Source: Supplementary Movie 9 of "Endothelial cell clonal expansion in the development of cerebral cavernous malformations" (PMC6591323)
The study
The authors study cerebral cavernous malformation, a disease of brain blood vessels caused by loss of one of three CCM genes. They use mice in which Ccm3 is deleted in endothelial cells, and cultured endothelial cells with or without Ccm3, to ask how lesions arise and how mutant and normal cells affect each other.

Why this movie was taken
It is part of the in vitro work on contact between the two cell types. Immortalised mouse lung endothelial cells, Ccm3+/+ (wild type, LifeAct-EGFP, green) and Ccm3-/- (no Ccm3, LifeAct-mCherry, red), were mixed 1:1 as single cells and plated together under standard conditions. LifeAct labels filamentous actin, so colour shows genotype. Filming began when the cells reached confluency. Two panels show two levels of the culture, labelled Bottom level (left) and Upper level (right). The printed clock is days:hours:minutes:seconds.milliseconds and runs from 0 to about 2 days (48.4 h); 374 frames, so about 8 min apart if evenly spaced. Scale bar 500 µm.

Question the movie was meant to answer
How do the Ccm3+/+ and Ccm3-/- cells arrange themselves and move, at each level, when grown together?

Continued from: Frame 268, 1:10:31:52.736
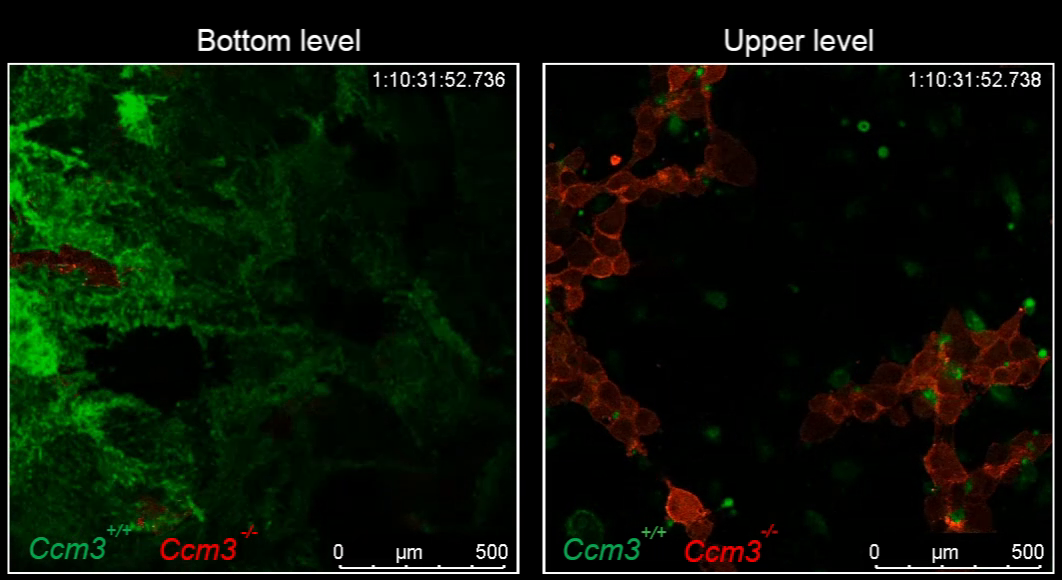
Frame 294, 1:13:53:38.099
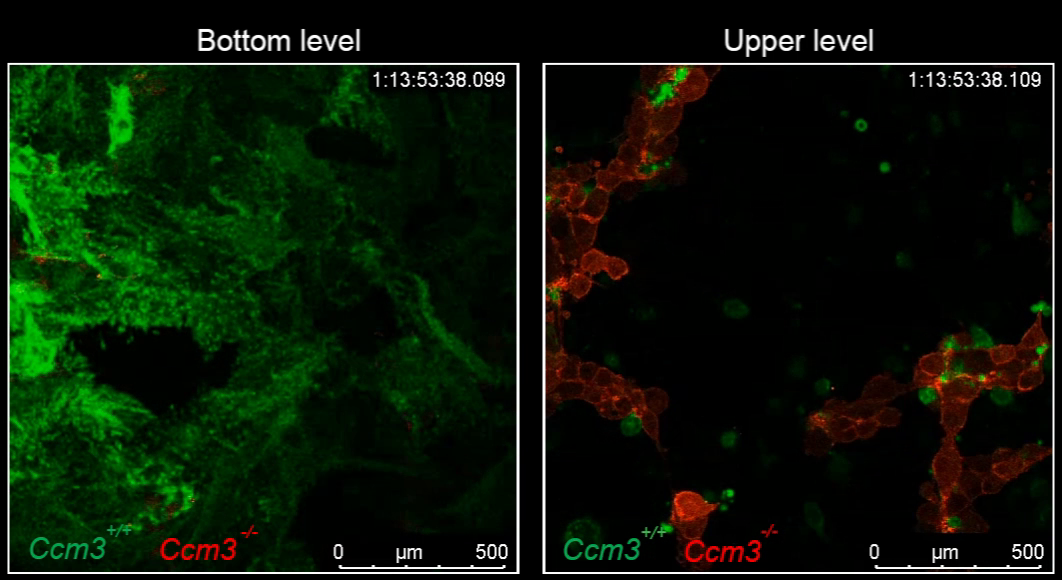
Mutant cells lose their last prominent basal foothold while wild-type cells take its place. The wedge thins steadily from about 35 h, splits into streaks with actin-rich points near 36.7 h, and is reduced to specks by 37.9 h, while wild-type puncta and fibres fill its track. Withdrawal along its whole width, ending in small bright remnants, suggests retraction from residual adhesions, with wild-type lamellae probably following or undercutting. The nearby cell-poor gap instead widens slightly, to about 70,000 µm², so wild-type cells advance readily where a mutant strand thins but not into that opening.

Above, mutants contract into narrower cords: the lobe near the top edge draws in and the central cluster slims, leaving thin necks. At the side, the loop's link to the lower chain is now a fine thread. The tether below the side chain, too thin to follow before, is clear and straight between about 35.7 and 36.7 h, then parts by 37 h; the chain keeps a pointed process and the cell below rounds up.

Wild-type actin forms a bright streak along the uppermost cord from about 36 h, so some wild-type cells, or fragments of them, probably adhere to mutant cords.

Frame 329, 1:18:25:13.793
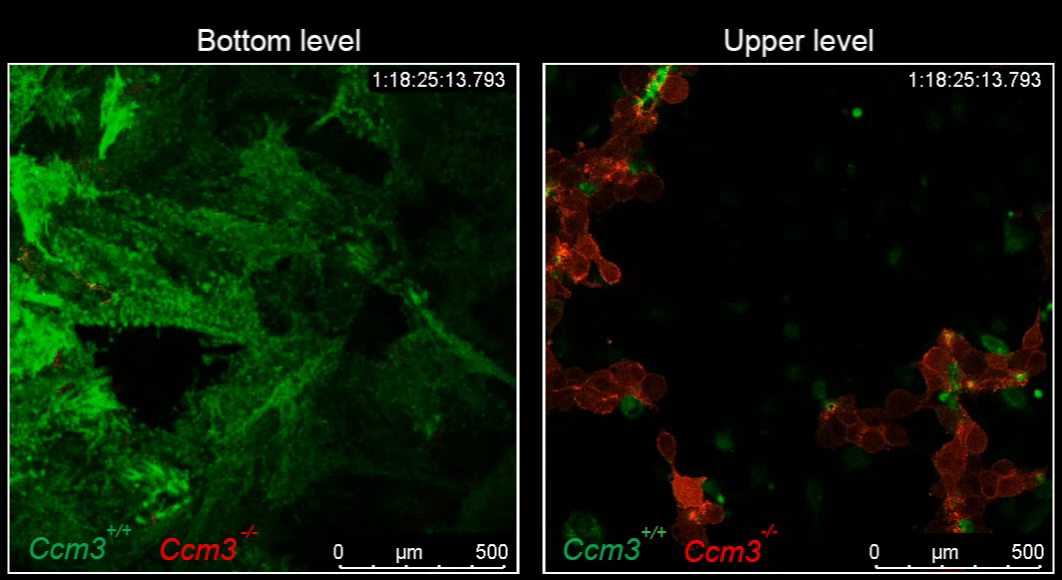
Mutant cells keep contracting and repacking their cords above a wild-type sheet that now holds almost all of the substrate. Below the side chain, the chain's pointed tip blunts by about 39.4 h as its end cell gathers into an oval. From about 41 h this cell is drawn off on a narrowing neck, and by 42 h it hangs between chain and lower mutant on thin threads at both ends. In the central cluster, the outlying arm is left on a narrow link, while cells beneath pack into a thicker cord, so tension seems to stretch weak contacts and compact strong ones. Wild-type actin remains along the uppermost cord, supporting real adhesion there.

Fine mutant threads still come and go in the old wedge's track, so withdrawal from the substrate was less complete than I implied.

Wild-type cells align obliquely across that track, and one cell in the open sheet rises and splits into two by about 39.6 h. The old gap's upper margin straightens, suggesting tension along the edge, without clear closure. Smaller openings elsewhere in the sheet also stay visible, so it is probably still remodelling.

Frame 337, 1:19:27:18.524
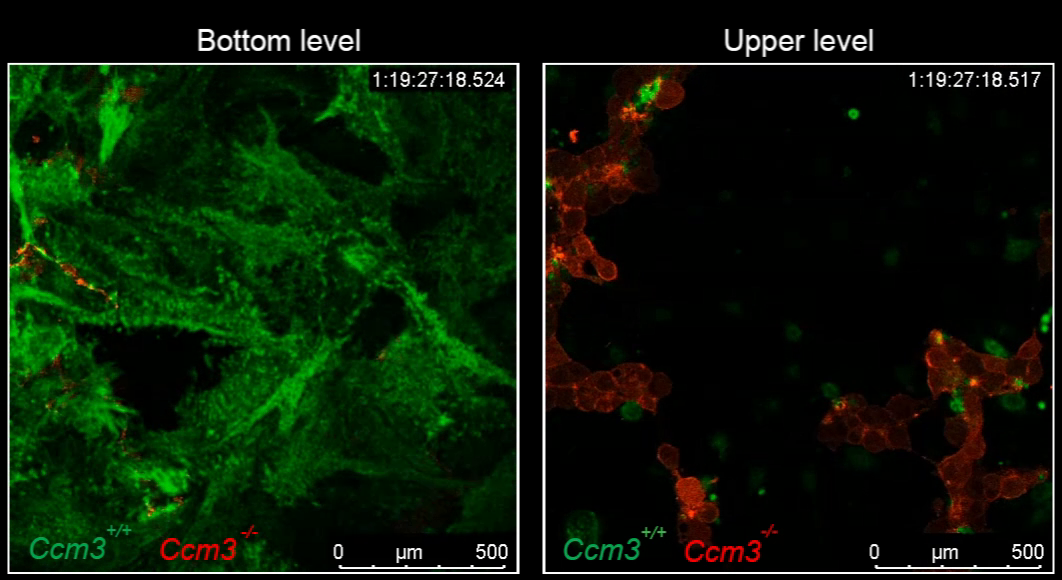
Mutant cells still keep thin contacts deep within the wild-type sheet, even though their bodies now lie mostly in the cords above. In the old wedge's track, broken mutant threads become a nearly continuous, actin-rich process from about 43.1 h, running along the seam between elongated wild-type cells. Other mutant specks brighten with it at the end, as they did briefly near 42.5 h, so a small upward focus shift probably contributes. Even so, the straighter, more continuous line suggests a real process under tension, perhaps tethering the side chain overhead, rather than renewed spreading.

Above, the small mutant body drawn off the side chain loses its thread to that chain by about 42.9 h and is pulled in on its stalk toward the lower mutant, so one cord has given up a cell to another group. The central cluster's outlying arm now hangs by a thread, while the thicker cords hold, consistent with contractility stretching weak contacts. Wild-type cells retain the substrate, without clear closure of the old gap.

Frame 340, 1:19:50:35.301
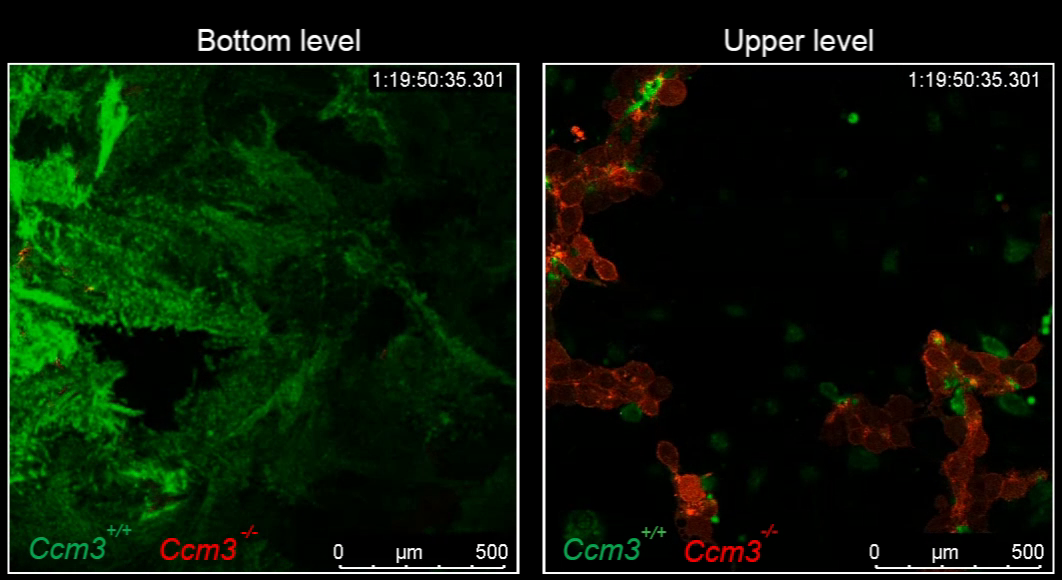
The two-level arrangement holds over these 23 minutes, and the mutant process in the old wedge's track probably lies slightly above the most basal wild-type actin. It stays continuous at first, then thins over the last two time points to a few specks. The other mutant threads nearby fade with it, while wild-type actin brightens on that side and dims across the opposite half. This pattern suggests the focal plane tilted or sank toward the substrate near the threads, so real retraction cannot be separated from loss of focus. My phrase "deep within the wild-type sheet" was therefore too strong: these processes may run over wild-type cells or between their upper edges.

Wild-type cells beside the persistent gap show sharp, parallel actin bundles and spiky margins, consistent with firm substrate adhesion, but they do not advance into it.

Above, mutant cords stay joined. The central cluster's outlying arm draws in slightly and its thread becomes hard to follow, so that weak link may be parting.

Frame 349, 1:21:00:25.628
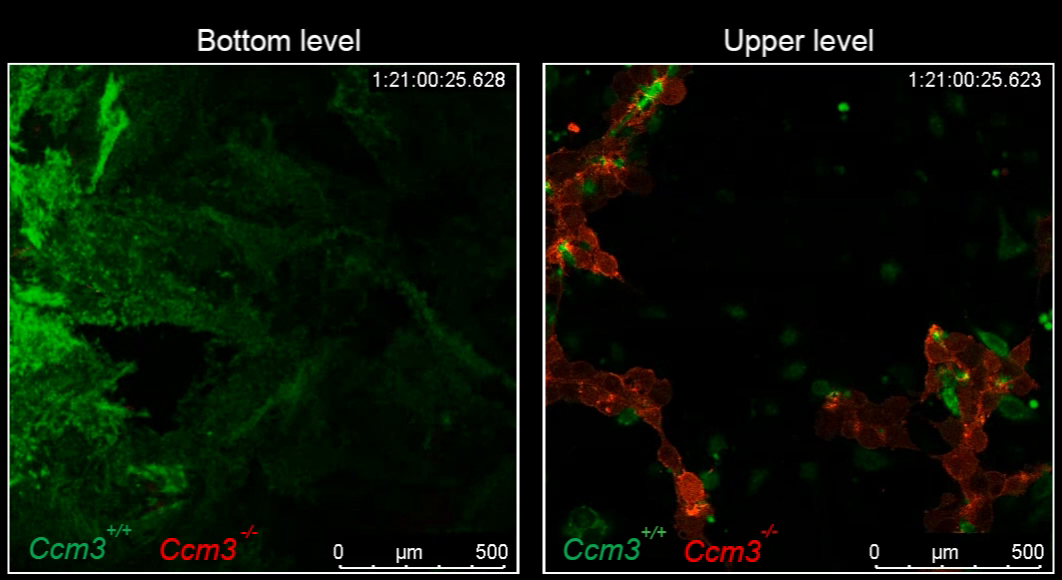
Mutant cells re-form links between separate upper-level cords, so contacts that thinned or parted earlier can be restored. Between the side chain and the lower mutant, the gap stays open until about 44.7 h; by 45.0 h the chain's end has narrowed into a process that meets the small stalked body. A rapid protrusion followed by mutant-mutant adhesion would explain this, with tension drawing the new bridge straight. The central cluster's outlying arm did not part, as I suggested it might: a fine thread to the main cord is visible from about 44.6 h, and broader contact follows, curving around a small opening. Near the top edge, neighbouring cells in the chain pack closer together.

Below, wild-type cells retain the substrate. Beside the old gap, their parallel actin bundles shorten into spikes and puncta, and one finger-like protrusion draws back, so firm adhesion there was temporary and the gap remains. General dimming again leaves actin loss uncertain, as it does the fading of the mutant threads.

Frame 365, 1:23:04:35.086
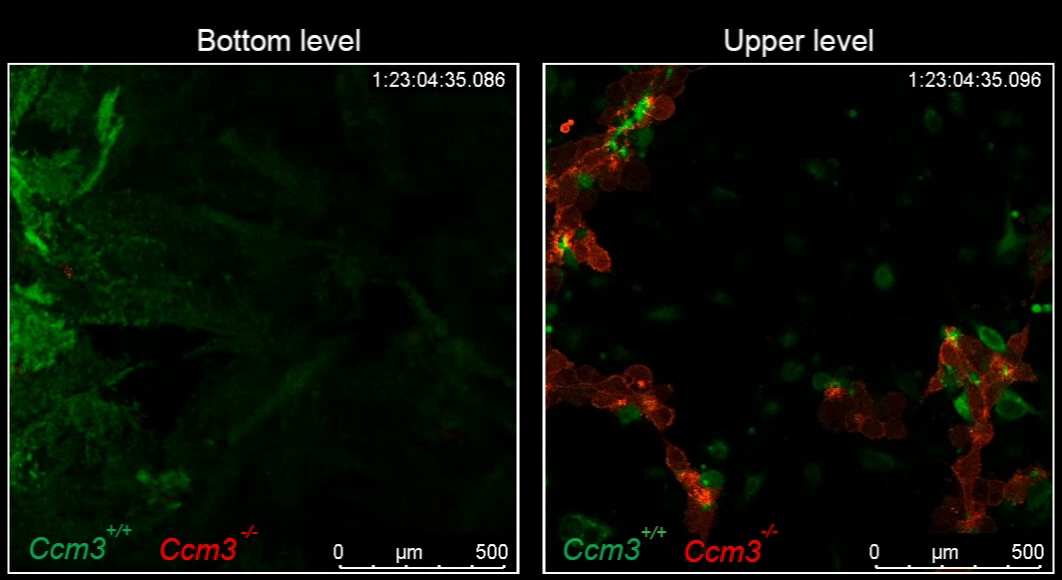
Mutant cells keep remodelling their upper cords, and of the two links they had just restored, one fails and one holds. The central cluster's outlying arm reduces its contact with the main cord to a fine thread by about 46.4 h, and a clear gap separates them by 47.1 h. The main cord itself slims into a narrow column below an angular, pointed cell group, consistent with contractility pulling on its remaining contacts. The side chain's new bridge first thickens, then thins to a fine neck from about 46.8 h without visibly parting. Wild-type cells beside the central cluster look spread or spindle-shaped, so they probably adhere to mutants or to wild-type cells underneath.

At the bottom level, the old gap joins the smaller opening beside it by about 46 h, and its wild-type margin is drawn into an oblique line. The wild-type sheet is therefore probably under tension and rearranging, not closing the gap. A compact mutant speck persists in the old wedge's track from about 46 h, perhaps a small contact or fragment. The late, widespread dimming again prevents reading actin loss.

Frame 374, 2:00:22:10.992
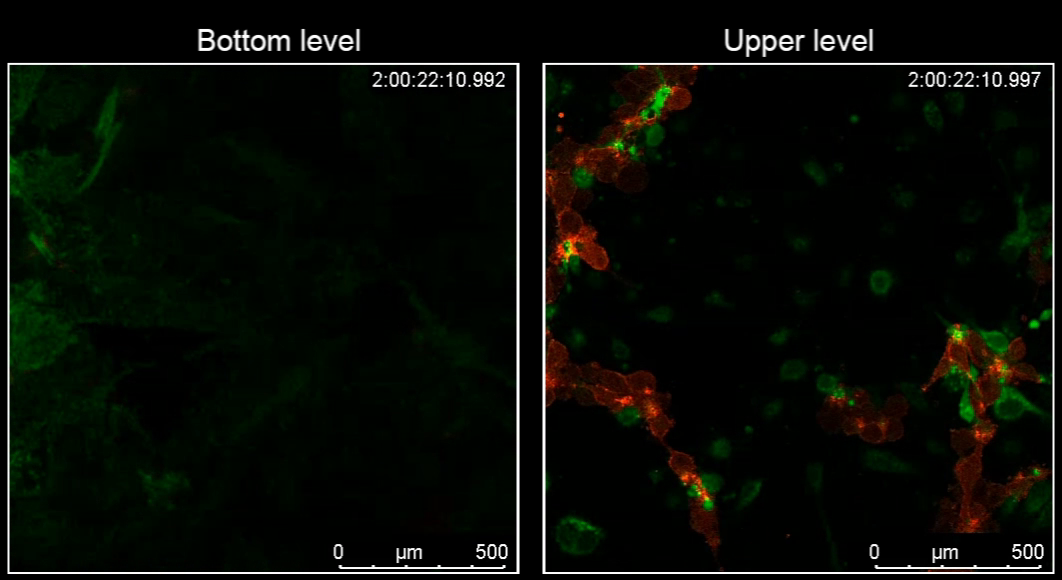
By 48 h the two genotypes are still separated by level: mutants lie in adherent cords above, and wild-type cells hold most of the substrate. Mutant contractility keeps reshaping the cords. Below the side chain, the lower mutant stretches into a spindle and trails a thin tail away from the chain, while their junction stays a narrow point. The angular mutant group loosens and one cell draws out into a long spike, yet the column below stays attached. Wild-type cells wedge among these mutants, one with a long process, so the genotypes can adhere and the sorting is incomplete.

The old gap keeps its outline, so the wild-type sheet still does not close it. The mutant speck in the wedge's track fades only at the end. Basal actin dims steadily everywhere while several wild-type cells in the upper level become clearer; both planes probably sank slightly, so this is not evidence of actin loss. Some upper wild-type signal may therefore come from the tops of basal cells.

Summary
Endothelial cells share a substrate through integrin adhesions and cell-cell junctions. At 0 h the two genotypes are interspersed at the bottom level, with scattered, mostly rounded bodies above. Until about 15 h they trade basal territory: mutant sheets form, fragment and rejoin among wild-type cells. From about 17 h, upper mutants flatten and join into clusters while basal mutant areas shrink, from about 20% of the field at 5.4 h to 8% at 22.8 h and under 1% by 31 h. By 34 h mutants form a few multicellular cords above. The last prominent basal mutant wedge withdraws by about 38 h, leaving fine threads. Until 48.4 h the cords contract, break and rejoin. Wild-type cells keep dividing after confluency: they round up into the upper level, split and sink back, most clearly between 20 and 40 h; at least one upper mutant also appears to divide. Mutant-mutant adhesion and contractility probably drive cord formation, while wild-type cells undercut mutants or take ground they release; force and adhesion were not measured. Focus changes probably explain much of the basal dimming at 34 and 48 h, so it does not show actin loss.

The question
The movie answers this partly. The arrangement is clear: a mixed layer at 0 h becomes a mostly wild-type basal sheet beneath mutant cords, as shown at 22.8, 34.0 and 44 h, with the cords persisting at 48.4 h. Movement also differs: wild-type cells spread, divide and realign along the substrate, whereas mutants withdraw from it and gather into contractile, branching cords. Sorting stays incomplete, since mutant threads remain below and wild-type cells lie among the cords. How most mutants reach the upper level is not settled. One could be followed: it rounded up off the substrate at 9 h, but then shrank and fragmented by about 15.7 h. Whether the others climb, are undercut or let go first is unknown. Without single-genotype controls, the movie cannot show that wild-type contact causes the separation. In the study's wound-assay movie, mutants on their own side stay spread on the substrate for 16 h, so they can hold it for a time. In human co-cultures, direct wild-type contact raises proliferation of CCM3-deficient cells (PMC9166869); division rates were not compared here.

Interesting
First, wild-type cells leave a cell-poor gap open from about 18 h to the end, and it roughly doubles as mutants withdraw, yet they fill the mutant wedge's track and keep dividing. They may lack a guiding contact or suitable matrix there, or sheet tension may hold the gap open. I am fairly sure of the gap, unsure of the cause. Membrane dye, matrix staining and laser cuts at its edge would test this.

Second, wild-type actin accumulates within mutant cords from about 25 h, with a bright streak from 36 h, often near actin-rich mutant spots (44 and 48.4 h). This could be heterotypic adhesion or engulfed fragments; I am moderately sure of contact. The study's contact movie shows wild-type cells sending long protrusions among mutants but keeping a straighter border with other wild-type cells, which fits active contact. VE-cadherin staining and high-resolution z-stacks would test this.

Third, mutants go from spread sheets to cords while leaving fine basal threads, resembling dewetting, where cohesion and tension overcome substrate adhesion. This is a tentative reading. ROCK inhibition, cadherin blocking and traction-force measurements, in mixed and mutant-only cultures, would test it.

